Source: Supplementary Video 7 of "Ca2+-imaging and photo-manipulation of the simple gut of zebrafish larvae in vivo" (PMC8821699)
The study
The authors film the gut of living, anaesthetised zebrafish larvae embedded in agarose, and use a calcium sensor and light-activated channels to study how different cell types take part in gut movement.

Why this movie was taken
It is one of several tests in which a small spot of blue light is shone on gut cells carrying ChR2-eYFP, a cation channel that opens in blue light. The larva is Tg(hsp70: Gal4); Tg(UAS: ChR2-eYFP) at 5 days post-fertilization. Heat shock at 3 days gave mosaic expression in gut cells including mucosal epithelial cells and bowling-pin-shaped cells resembling enterochromaffin cells. The sample frames are a single greyscale transmitted-light view with no printed clock, labels or scale bar; no calcium sensor is used. The methods give a 1 s exposure per frame, and playback is 5 times faster than real time. The times of light on and off, and which end of the view is oral, are not stated for the movie file.

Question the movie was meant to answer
Does the gut's shape or movement differ between periods with and without the blue spot, and if so, where along the gut?

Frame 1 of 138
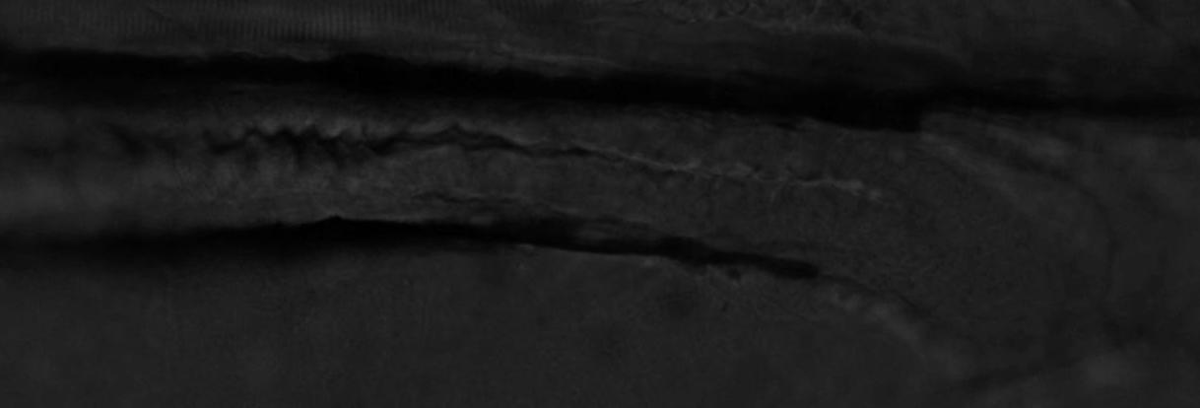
The gut of this 5-day larva is a simple tube: a folded mucosal epithelium facing the lumen, wrapped by thin smooth muscle with enteric neurons in the wall. In zebrafish of this age, muscle contraction, paced partly by muscle and interstitial cells and tuned by enteric neurons, sends spontaneous waves along the gut. Enterochromaffin cells in the epithelium can release serotonin onto nearby nerve endings, so an epithelial signal could alter motility. The experiment tests this: blue light should open ChR2, let cations in and depolarise whichever mosaic cells carry it. Because expression is not restricted to one cell type, any response would not by itself identify the cell responsible.

Here the gut lies between dark bands, probably melanophore pigment, beneath striated trunk muscle. Its lumen is nearly closed: the opposing epithelial surfaces meet along a narrow, crooked seam, sharply pleated in one stretch and smoother toward the end where the tube bends ventrally. That bend is probably the hindgut approaching the vent, though orientation is not given. No distended pocket or obvious constricting ring is visible. One frame cannot distinguish rest from a pause between waves, and no light spot is evident, so this serves only as a starting shape.

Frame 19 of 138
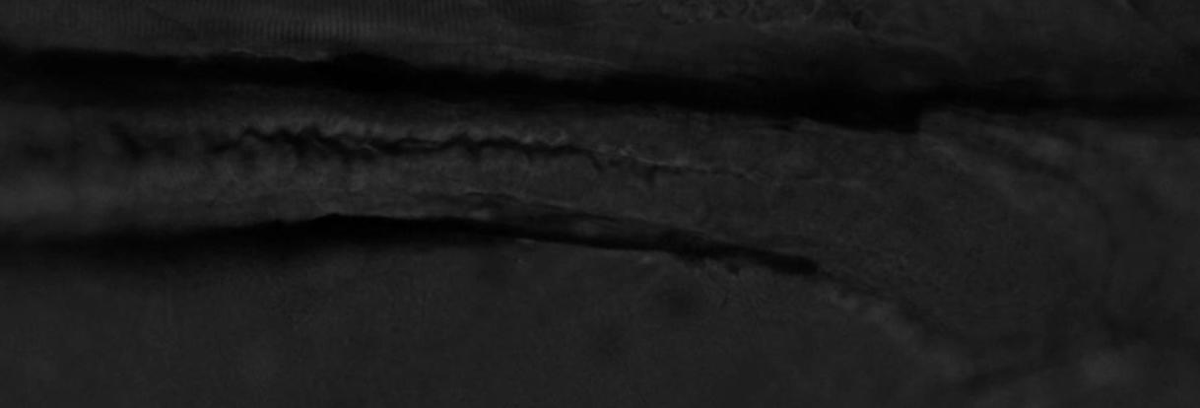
The gut probably shortened lengthwise early in this interval and then mostly held that shape. The mucosa, initially smooth between the pleated stretch and the bend, crumpled into close folds. Most of this was complete by about frame 7; the folds nearest the bend kept wavering until about frame 12, while the pleated stretch farther away hardly moved after frame 4. The pleated stretch and a wall fold beneath it shifted slightly toward the bend, while the clear end of the lumen seam receded from it. Pigment bands and trunk muscle stayed nearly still, so the gut moved within the body.

Longitudinal smooth muscle shortening the tube would make the softer epithelium buckle like an accordion. Recoil after an earlier stretch could do the same, and the seam's far end came and went at first, so part of its recession may be loss of focus. No narrow ring travels along the gut, so this does not look like a propagating peristaltic wave. With no blue spot visible and its timing unknown, spontaneous motility explains this as well as ChR2 activation does.

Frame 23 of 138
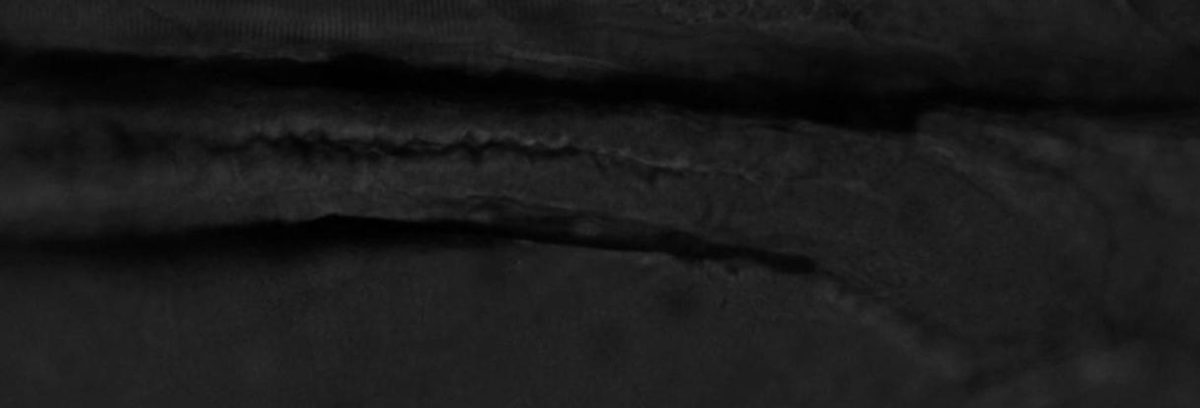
The mucosa in the originally pleated stretch, away from the bend, has partly unfolded, while the folds nearer the bend keep almost the same spacing. The tall pleats and the grooves running from the seam into the ventral mucosa soften mainly between frames 20 and 21. Smaller, rearranged pleats are then present by frame 23. A recognisable fold at the bend-side edge of this stretch slides slightly toward the bend over the same frames, while the neighbouring pigment edge stays still.

The epithelium is probably being drawn out locally as the smooth muscle around it changes tension, so this is not a release of the whole shortened segment. Slight rolling of the tube could also bring a different set of folds into focus. The outer wall does not visibly narrow, and no ring forms or travels, so peristalsis is still not evident. With no visible blue spot, this local change cannot be assigned to ChR2 activation.

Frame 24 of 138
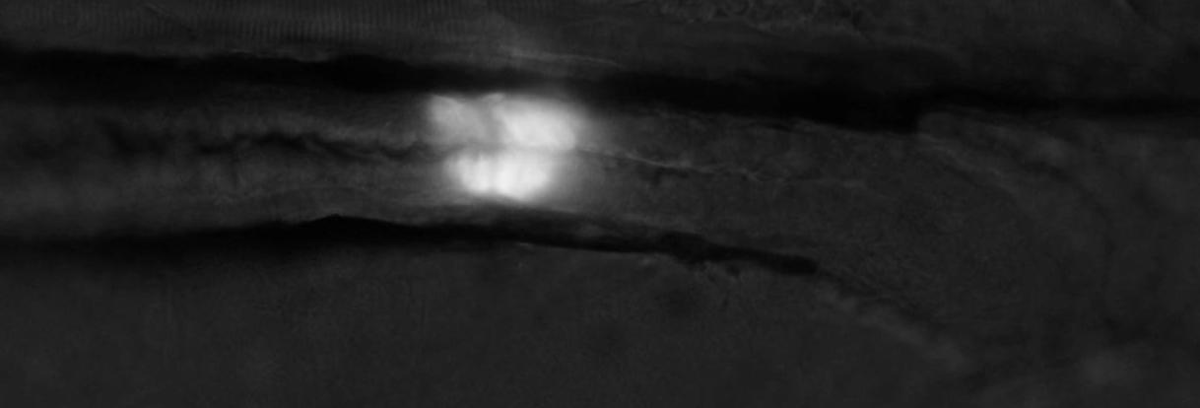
The blue spot has come on, and ChR2 in the cells beneath it should now be opening and letting cations in to depolarise them. Light appears abruptly between frames 23 and 24 in the mucosa on both sides of the lumen seam, at the bend-side end of the pleated stretch. It is probably mostly eYFP fluorescence, perhaps with scattered blue light. Its blocky patches, separated by dimmer gaps, fit mosaic expression, but they show where illuminated protein lies, not how strongly cells depolarise or which cell type they are. The earlier shortening and unfolding therefore most likely occurred before stimulation, as spontaneous motility.

Outside the spot, away from the bend, the sharp pleats have already given way to a darker, less regular seam with a few ventral grooves. The mucosa there has probably shifted or rolled, but unfolding was already under way and glare hides the stimulated folds. The outer wall and pigment edges hold steady, with no constricting ring, so a light-evoked contraction is not yet established.

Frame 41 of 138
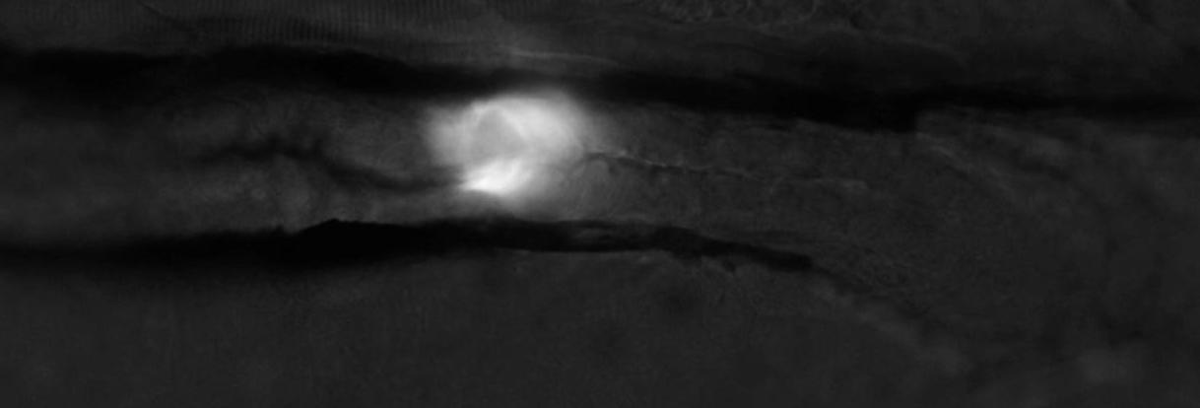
The gut responds beside the light on one side only, the first candidate for a light-evoked response. From the first few lit frames, the lumen seam next to the spot on the side away from the bend drifts toward the ventral wall, by about one sixth of the gut's depth by frame 32 and over a quarter by frame 41. At frame 28, four frames after light-on, the pleats beside the spot abruptly retreat from it, leaving a smooth, streaked stretch, and the ChR2-eYFP mucosa folds into a curved band around a dimmer centre. That shape holds to frame 34. From frame 35 to 41 the mucosa farther away moves vigorously: deep grooves gather, crowd together and smooth out again.

Smooth muscle at the lit segment is probably pulling or twisting the tube, bunching the dorsal epithelium and pushing the lumen off centre. The ventral wall margin lifts only slightly there, so this is not a symmetrical ring. Toward the bend, the seam hooks near the spot but otherwise barely moves. The short delay and the one-sided activity fit depolarised cells recruiting muscle, directly or through serotonin or nerves. The unfolding had begun just before the light, so coincidence remains possible.

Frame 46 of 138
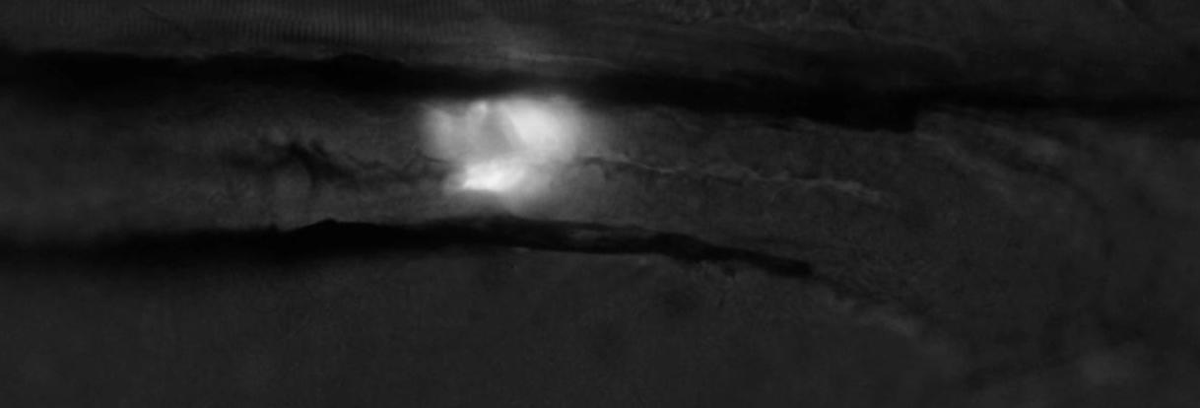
The stimulated segment keeps its displaced lumen while the folds around it are partly rearranged, with the light still on. Mostly by frame 43, the broad, smooth seam on the side away from the bend has become thinner and crinkled again, with dark folds gathering farther from the spot. The epithelium is probably being released from stretch and re-pleating as longitudinal muscle tension shifts, although rolling could also bring new folds into focus. The seam beside the spot nevertheless stays well ventral of where it lay before the light, about a fifth of the gut's depth lower.

Under the light, the curved band separates into patches with a dimmer gap, so ChR2-bearing mucosa is being refolded. Its ventral edge and the wall beneath form a small peak toward the lumen, sharpest at frames 44 to 45, then ease by frame 46. This could be a weak local squeeze by circular muscle, but the dorsal margin does not match it, so it is not a ring. The bend-side seam loses its hook and can be followed slightly farther toward the bend, where movement is only now beginning. The folding is therefore transient, but the offset of the lumen persists under steady light, as a maintained ChR2 effect would.

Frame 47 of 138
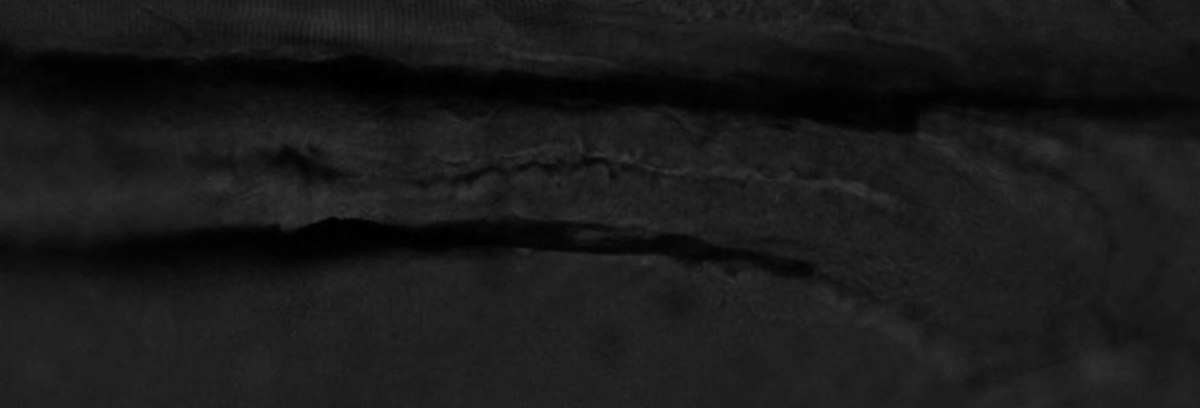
The blue light has gone off, so ChR2 should now be closing and the cells beneath it repolarising. ChR2 typically closes within tens of milliseconds, far less than one exposure, so the abrupt loss of eYFP glow reflects the end of excitation, not loss of protein. The stimulus spanned frames 24 to 46.

With the glare gone, the lit segment shows a lumen that has been pushed off centre. At the end of the segment away from the bend, the seam lies about a quarter of the gut's depth closer to the ventral wall than before the light, then slopes back toward its old level on the bend side. The dorsal mucosa here is thicker and the ventral mucosa thinner, probably because muscle has bunched or rolled the epithelium on one side. The lumen is nearly closed but no deep ring is present, so any circular contraction was weak or asymmetrical when the light ended. Muscle relaxes more slowly than ChR2 closes, so persistence into this first dark frame is compatible with a light effect.

Away from the bend, the dark folds have rearranged modestly and the adjoining seam looks smoother, probably continuing motion already under way.

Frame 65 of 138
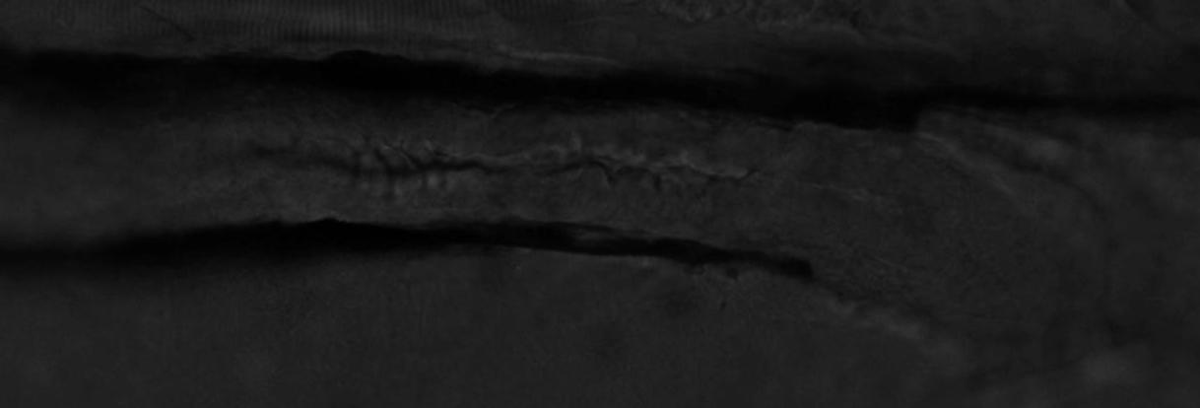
The gut calms within about five frames of light-off, then starts moving again in the dark. By frame 52 the seam beside the formerly lit segment has drifted back dorsally, though not to its pre-light level, the smooth stretch has crinkled, and fold movement is nearly gone. This is what release of a light-driven muscle tension would look like, although a spontaneous movement ending by chance would look the same.

Small shifts return away from the bend at about frame 56. Between frames 59 and 65, the mucosa gathers quickly from both sides: fine pleats with ventral grooves replace the dark folds, nearer the formerly lit segment, while the bend-side folds crowd together and the clear end of the seam retreats from the bend. The pigment bands stay nearly still.

Longitudinal muscle is probably shortening the segment and buckling its epithelium, as in the opening frames, though a focus shift could exaggerate the seam's retreat. No ring travels along the wall. Movement of this kind therefore does not need ongoing ChR2 activation. Unlike the movement under light, it involves the bend side as well, so it is not simply a repeat of that response.

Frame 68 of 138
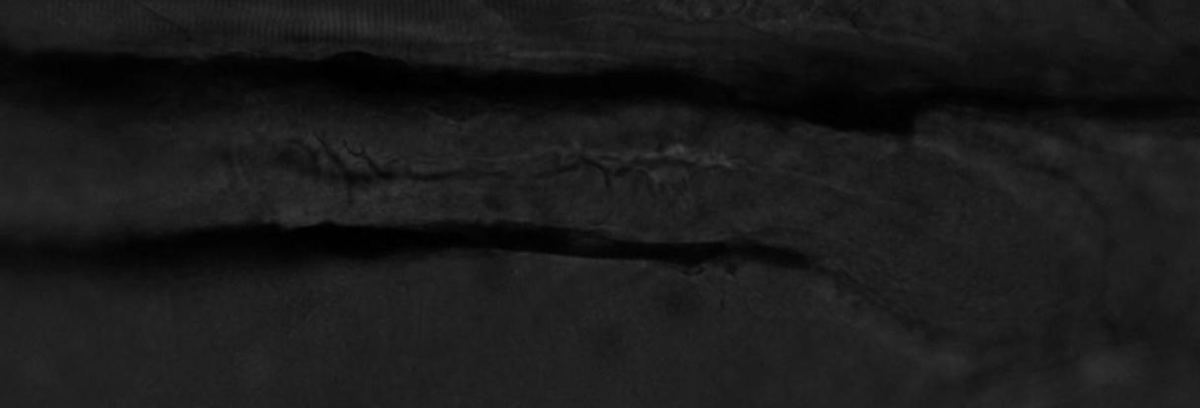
The gut lengthens again in its middle stretch, about 20 frames after light-off, so the shortening at frame 65 was brief. The fine ventral pleats soften first, by frames 66 to 67. Then, mostly in the single step to frame 68, the remaining folds are drawn away from the bend as a few dark oblique creases, and the seam between them and the bend-side folds becomes thin and smooth. Muscle beyond the pleated stretch is probably pulling it while its own longitudinal tension falls.

The bend-side folds stay crowded around one persistent groove, and the wall around them bulges slightly, whereas the ventral pigment nearer the bend lifts toward the lumen. That could be weak, uneven circular tension. However, trunk tissue also changes appearance in this step, so a body or focus shift may contribute, and no travelling ring is established.

The gut made a similar pull away from the formerly lit segment during illumination. Its recurrence without light favours spontaneous motility, although a delayed after-effect remains possible.

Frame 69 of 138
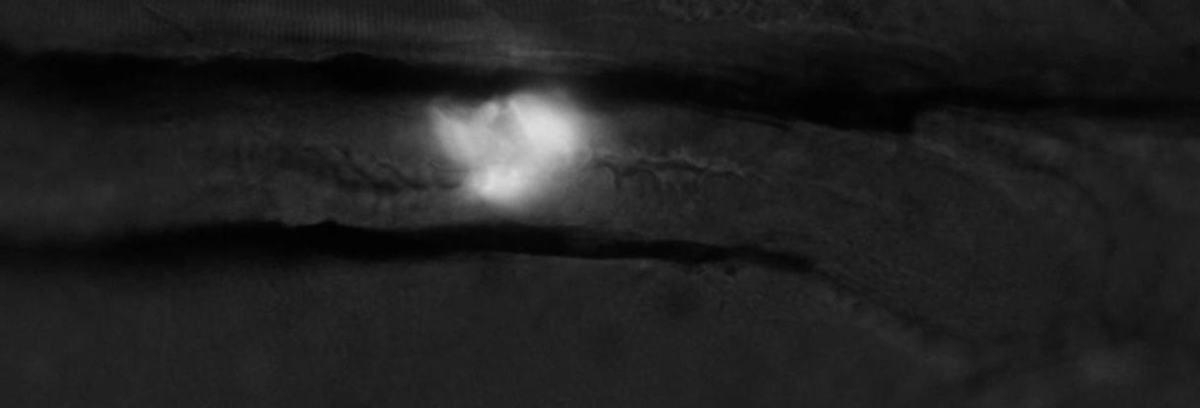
The second blue-light pulse has begun after 22 dark frames, so ChR2 in the lit mucosa should be opening again and depolarising the cells that carry it. The eYFP glow now forms a broad, notched dorsal mass and a smaller ventral patch, instead of the two strips seen at frame 24. The gut moved between pulses, so the same spot probably covers a differently folded piece of mosaic epithelium, and possibly a different set of ChR2 cells.

The mucosa on either side is also re-pleating in this single step. Away from the bend, the few sharp oblique creases give way to a finer, wavy seam reaching the spot; toward the bend, the folds form a more regular row of rounded ventral grooves. Longitudinal tension is probably easing after the pull at frame 68, or focus has shifted back. Because the gut was already moving when the light came on, this change cannot be credited to ChR2, and the lit segment shows no narrowing of its outer wall.

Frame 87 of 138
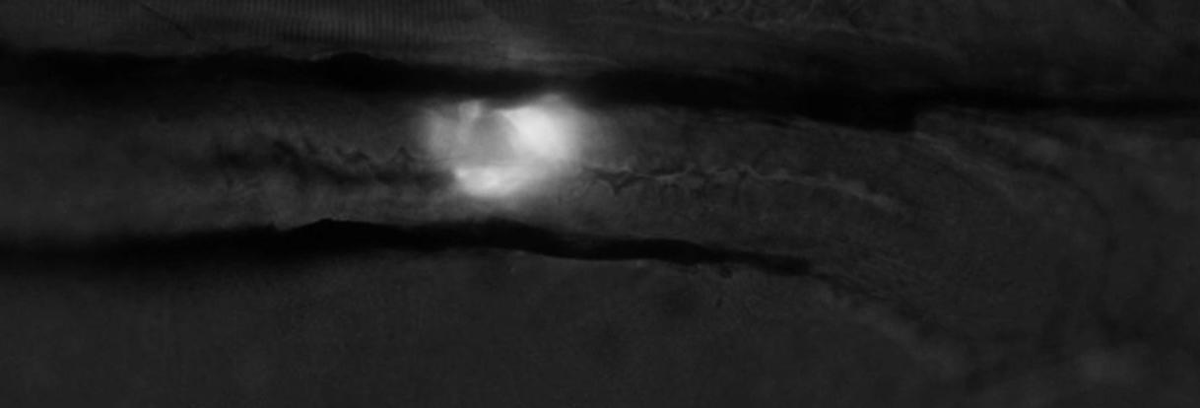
The gut cycles through pulls and releases during the second pulse, so steady blue light is not holding the muscle in one contracted state. Beside the spot, on the side away from the bend, the lumen seam is again pushed ventrally, by about a fifth of the gut's depth compared with the dark interval, and is lowest at frame 74 before easing partway back. That push began at frame 68, before the light, but it deepens under it. The mucosa there flattens to a few oblique creases by frame 75, is nearly smooth at frame 78, refolds, and carries fine pleats again by frame 87.

The lit ChR2-eYFP mucosa is tugged back and forth about every four to five frames, being compact at about frames 74, 78 and 83; at frame 84 a ventral tongue stretches away from the bend. Rhythmic muscle tension probably drags the lit epithelium. The ventral wall beneath the spot bows outward by about a tenth of the gut's depth, with only small, brief peaks toward the lumen, so there is no closing ring.

Toward the bend, the mucosa now moves almost as strongly as on the other side, unlike in the first pulse. Similar pulling without light still makes spontaneous motility a possible contributor.

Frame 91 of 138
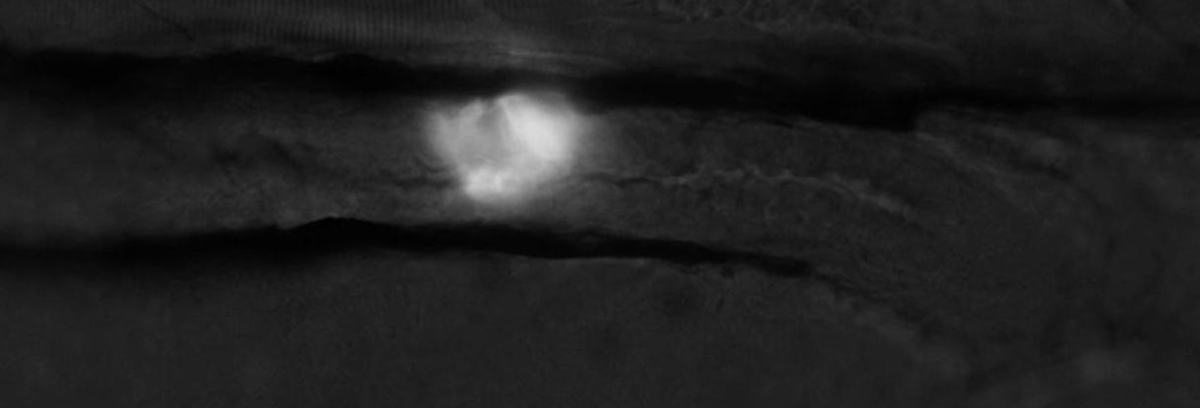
The gut goes through another quick pull-and-release while the second pulse stays on, with the mucosa on both sides of the spot ending more drawn out. Away from the bend, the fine pleats flatten into thin, straight lines by frame 88, partly re-form as small oblique folds at frames 89 to 90, then give way at frame 91 to a smoother seam, with a few faint creases farther off. Toward the bend, the crooked seam and its ventral grooves persist through frame 90, then soften in the last step. Longitudinal tension is probably rising and falling within a few frames, though rolling or a focus shift could blur the pleats too.

Under the light, the ventral ChR2-eYFP patch is drawn into a wedge pointing away from the bend, then shortens and rounds up. The ventral wall's arch flattens by frame 91, so any weak circular contraction there is transient despite steady light. With no travelling ring, recurrent spontaneous motility still explains this, while modulation by ChR2 remains untested.

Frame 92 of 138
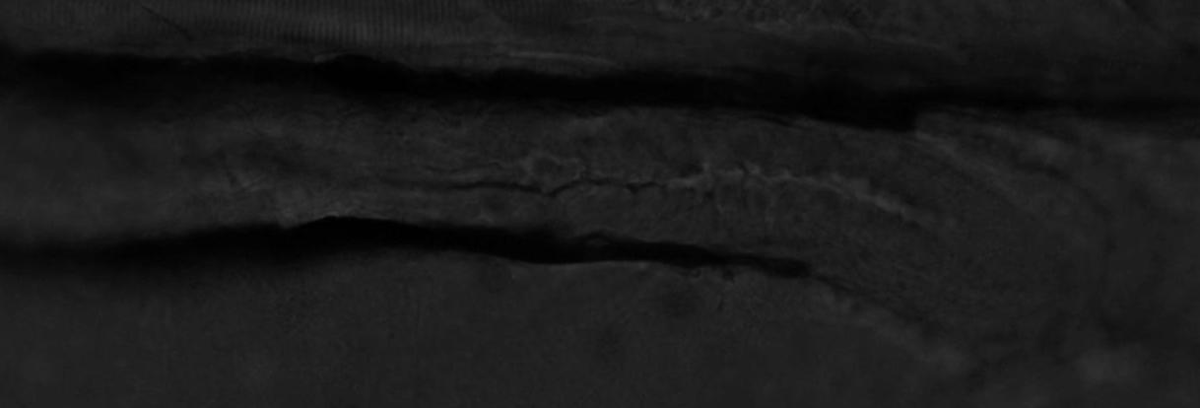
The second blue-light pulse has ended, so ChR2 should be closing and its cells repolarising; this pulse, like the first, lasted 23 frames (69 to 91).

The light has again left the lumen off centre. The mucosa uncovered at the spot has a thin, closed seam, fairly straight away from the bend but kinked ventrally where a rounded, scalloped dorsal fold presses on it. This seam lies closer to the ventral wall than it did through most of the dark interval before the pulse, and the wall beneath it bows outward by about a tenth of the gut's depth. The dorsal epithelium is probably bunched or rolled so that it pushes the lumen and wall ventrally. The gut is slightly deeper here, not narrower, and shows no ring, arguing against a strong circular contraction when the light ended.

Away from the bend, the oblique creases flatten further, suggesting the pull seen at frame 91 continues. Toward the bend, the ventral grooves sharpen again and a small notch appears in the ventral pigment edge. Tension may be easing there, but trunk texture sharpens too, so refocusing may contribute. One step cannot separate a light-off response from motility already under way.

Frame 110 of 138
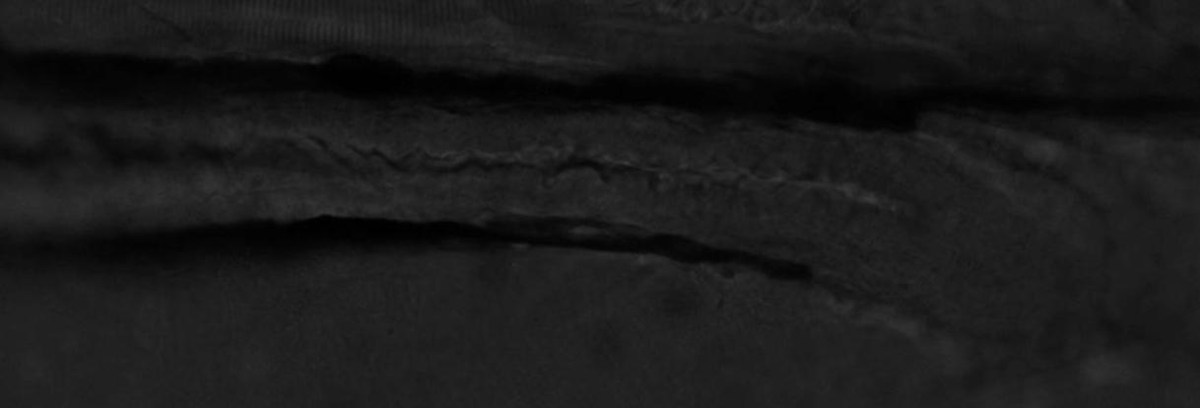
The gut relaxes after light-off and becomes quiet within about five frames, as it did after the first pulse. By frame 95 the mucosa away from the bend has gathered from faint creases into a wavy, pleated seam, and by frame 98 the displaced lumen has moved back dorsally to its earlier dark position. The outward bow of the ventral wall beneath the spot also recedes, mostly by frame 98 and completely by about frame 105. Both movements are best read as release of the tension that had pushed the lumen and wall ventrally, not as a new squeeze. Folding then changes little to frame 107, and the bend-side grooves soften gradually.

This second settling after light-off strengthens the case that ChR2 activation was helping to maintain the movement. The strong dark movements at frames 59 to 68 show that light is not required for motility.

Farthest from the bend, a mottled dark band faintly appears in line with the lumen by frame 107 and strengthens by frame 110. Folded mucosa or luminal material is probably moving into view there, perhaps starting another movement well away from the spot.

